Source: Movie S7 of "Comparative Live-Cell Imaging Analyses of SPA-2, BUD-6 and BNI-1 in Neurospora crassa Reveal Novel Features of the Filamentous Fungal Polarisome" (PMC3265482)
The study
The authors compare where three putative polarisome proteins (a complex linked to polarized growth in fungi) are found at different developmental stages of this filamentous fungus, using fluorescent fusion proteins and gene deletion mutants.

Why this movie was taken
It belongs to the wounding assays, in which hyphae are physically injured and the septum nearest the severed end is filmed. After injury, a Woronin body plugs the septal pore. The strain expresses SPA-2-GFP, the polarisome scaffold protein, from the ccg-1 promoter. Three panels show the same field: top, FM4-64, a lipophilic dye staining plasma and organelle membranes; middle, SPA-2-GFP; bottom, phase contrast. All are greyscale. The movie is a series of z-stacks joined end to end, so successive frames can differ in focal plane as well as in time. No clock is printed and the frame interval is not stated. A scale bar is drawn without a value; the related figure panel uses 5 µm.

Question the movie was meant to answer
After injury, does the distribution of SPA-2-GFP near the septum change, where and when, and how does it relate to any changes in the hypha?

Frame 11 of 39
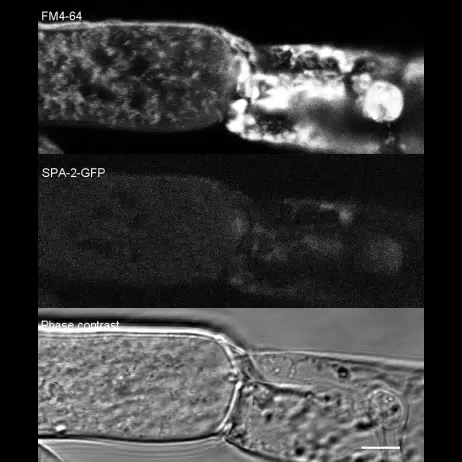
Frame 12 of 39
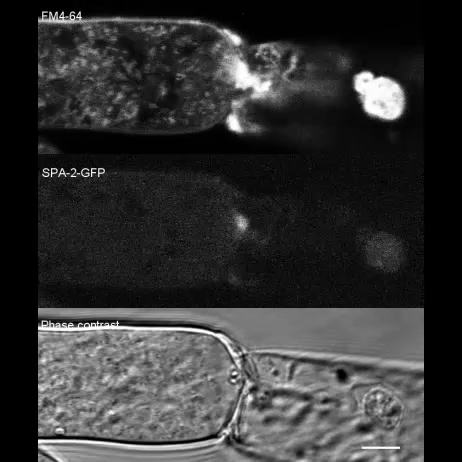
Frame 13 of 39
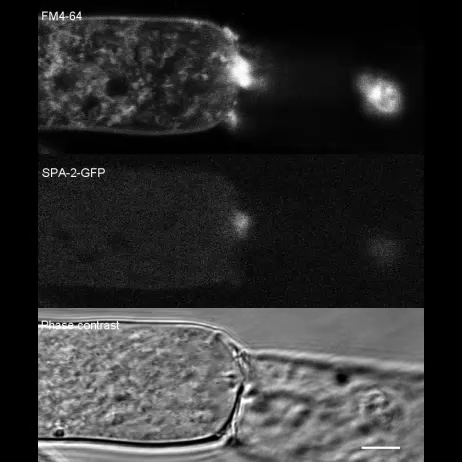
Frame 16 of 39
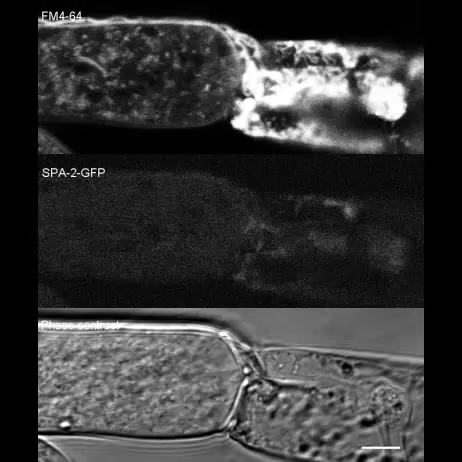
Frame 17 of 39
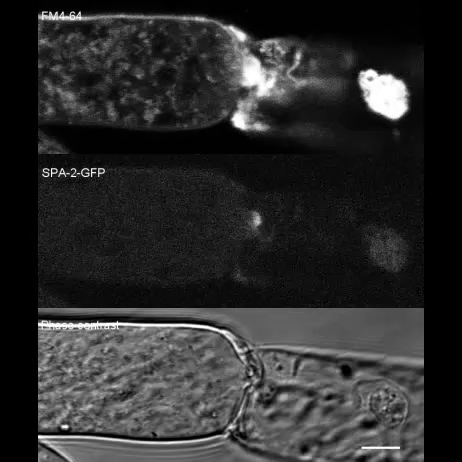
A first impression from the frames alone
A pair of refractile bodies travels from the plugged septum and stays close behind the growing apex. Seen: two small bodies sit at the survivor's septal face (frames 8-12), a body lies in the septal gap (16), bodies lie inside the first bulge (17-20), and a pair is visible in the bud (24-30) and then at its leading corner beside the SPA-2 cap (31-39). Passive contents might be left behind as the bud lengthens, but these keep pace with the front. Inference: they may be Woronin bodies pushed out of the pore and carried or tethered to the new apical cortex, which would show how a plug is cleared. Continuity between stacks and identity are unproven.

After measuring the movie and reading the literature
Bodies from a plugged wound follow new tip
In one of four filmed fungal threads regrowing after a cut, small refractile bodies first seen beside the plugged cross-wall were later found about 1.25 µm behind the advancing tip's polarity-protein cap, whereas in the other three such bodies stayed at the cross-wall.

This is one hypha of four, and what the bodies are and what moves them are untested: no HEX-1 label, no continuous volumes, no tether mutant, no passive tracer.

When a Neurospora hypha is cut, a Woronin body plugs the nearest septal pore and a new tip soon grows out through that septum. What becomes of the bodies there? In this movie two small refractile bodies sit against the survivor's face of the septum, just behind a SPA-2-GFP spot at the pore (frames 8-12). One lies in the septal gap (16), then in the first bulge (17-20), and a pair is in the bud (24-31). In the last stacks one or two bodies lie in the upper leading corner, beside the SPA-2 cap. They turn from bright to dark with focus, as refractile objects do, and blobs as strong are scarce in the survivor's cytoplasm.

In 25 frames the distance to the SPA-2 peak has a median of 1.25 µm (0.83-1.96) and no trend, while both move about 18 µm in the image and the bud reaches 13 µm. The bodies also follow the cap off axis. Limits: seeds were set by hand, the SPA-2 peak was sought within 3.7 µm of them, one omitted weak frame gave 2.1 µm, contrast is poor in frames 32, 33, 36 and 39, and stack joins each hide up to 4.0 µm of movement. Continuity is inferred.

The other wounding movies go against a general rule: in S5 and S11 refractile bodies end up at the edge of the opened pore and stay there as tips grow on, and in S6 they remain in the septum (0 of 3).

The authors mark the septal body here as the Woronin body (Figure 4D). Their text gives two fates for the plug, pushed aside or left in place, and their model leaves the Woronin body at the septum. Yet the last phase panel of Figure 4D shows a bright body at the tip corner, unmentioned. The paper contains the picture but not the finding. My searches found no report of it. The nearest paper shows an engineered LAH-1/LAH-2 fusion holding Woronin bodies beneath the Neurospora tip and at the pore; it is not about wounding.

Keeping pace is no proof of a tether. Bodies nearest the pore enter the bud first and should be at its front, and cytoplasm flows with the tip; I think this slightly likelier. Nor is it shown that these bodies occluded the pore: they sit about 1 µm behind it, and dye-stained material remains at the rim. Labelled HEX-1 in continuous volumes, with and without Leashin, would decide.

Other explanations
(1) Passive carriage at the front of inflow: about 55% as mechanism; fits first-in position; the small gap and the turn to the corner need flow directed at the growth site, which is plausible; untested. (2) Different bodies at septum and apex, e.g. Woronin bodies newly arrived in the bud: about 20%; for: unfilmed joins of up to 4 µm and weak contrast in 32-33; against: strong blobs are rare in the cytoplasm (0-1 per frame above 5 SD) and intermediate positions were filmed. (3) Lipid droplets, vacuoles or other organelles: about 30%; for: no HEX-1 label, FM4-64 not decisive; against: refractility, septal position, authors' label. (4) Spitzenkörper in phase: under 5%; bodies are sharply refractile and present before any tip. (5) Focus, compression or drift artefact: under 5%; contrast inverts as expected and about 2 µm drift cannot give 18 µm. (6) The true pore plug stayed at the rim and the travellers are spares: about 50%; FM4-64-bright material remains at the lower rim in frames 22 and 30-34.

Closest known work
PMC3265482 (source, opened): same movie; reports plug pushed aside or left in place, not carried. PMC2690989 (opened, passages) is the nearest other paper: in N. crassa Woronin bodies are tethered by LAH-1 to the cortex in a delocalised pattern, LAH-2 sits at apex and septal pore, and an engineered LAH-1/LAH-2 fusion clusters HEX assemblies just beneath the tip and at the pore. Same: Woronin bodies held beneath an apex. Differs: that result is an engineered strain and not a wound response. Left as new: bodies first seen at a plugged septum later found behind the regenerating apex, in one unengineered-tether hypha. PMC5519613 (opened, passages): A. niger growth after laser dissection; regrowth needs Woronin bodies, passages read do not describe the plug's fate. PMC5745230 (opened by word search, no match for reopening or regrowth). Not opened, listings only: PMC9882315, PMC5656841, PMC5345055, PMC2694278.

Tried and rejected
Automatic frame registration: row shifts usable, column shift uninformative on a horizontal hypha, so drift was judged from landmarks. Automatic blob peaks also caught septal edges, and weak frames were set by hand. A resolved pair in all of 31-39: rejected, often one body. Keeping pace as proof against passive transport: rejected. First scale-bar estimate was wrong and replaced by a check. Repetition in S5, S6, S11: not found. Not done: tracking a passive marker inside the bud; quantitative tracking of bodies in the other movies.

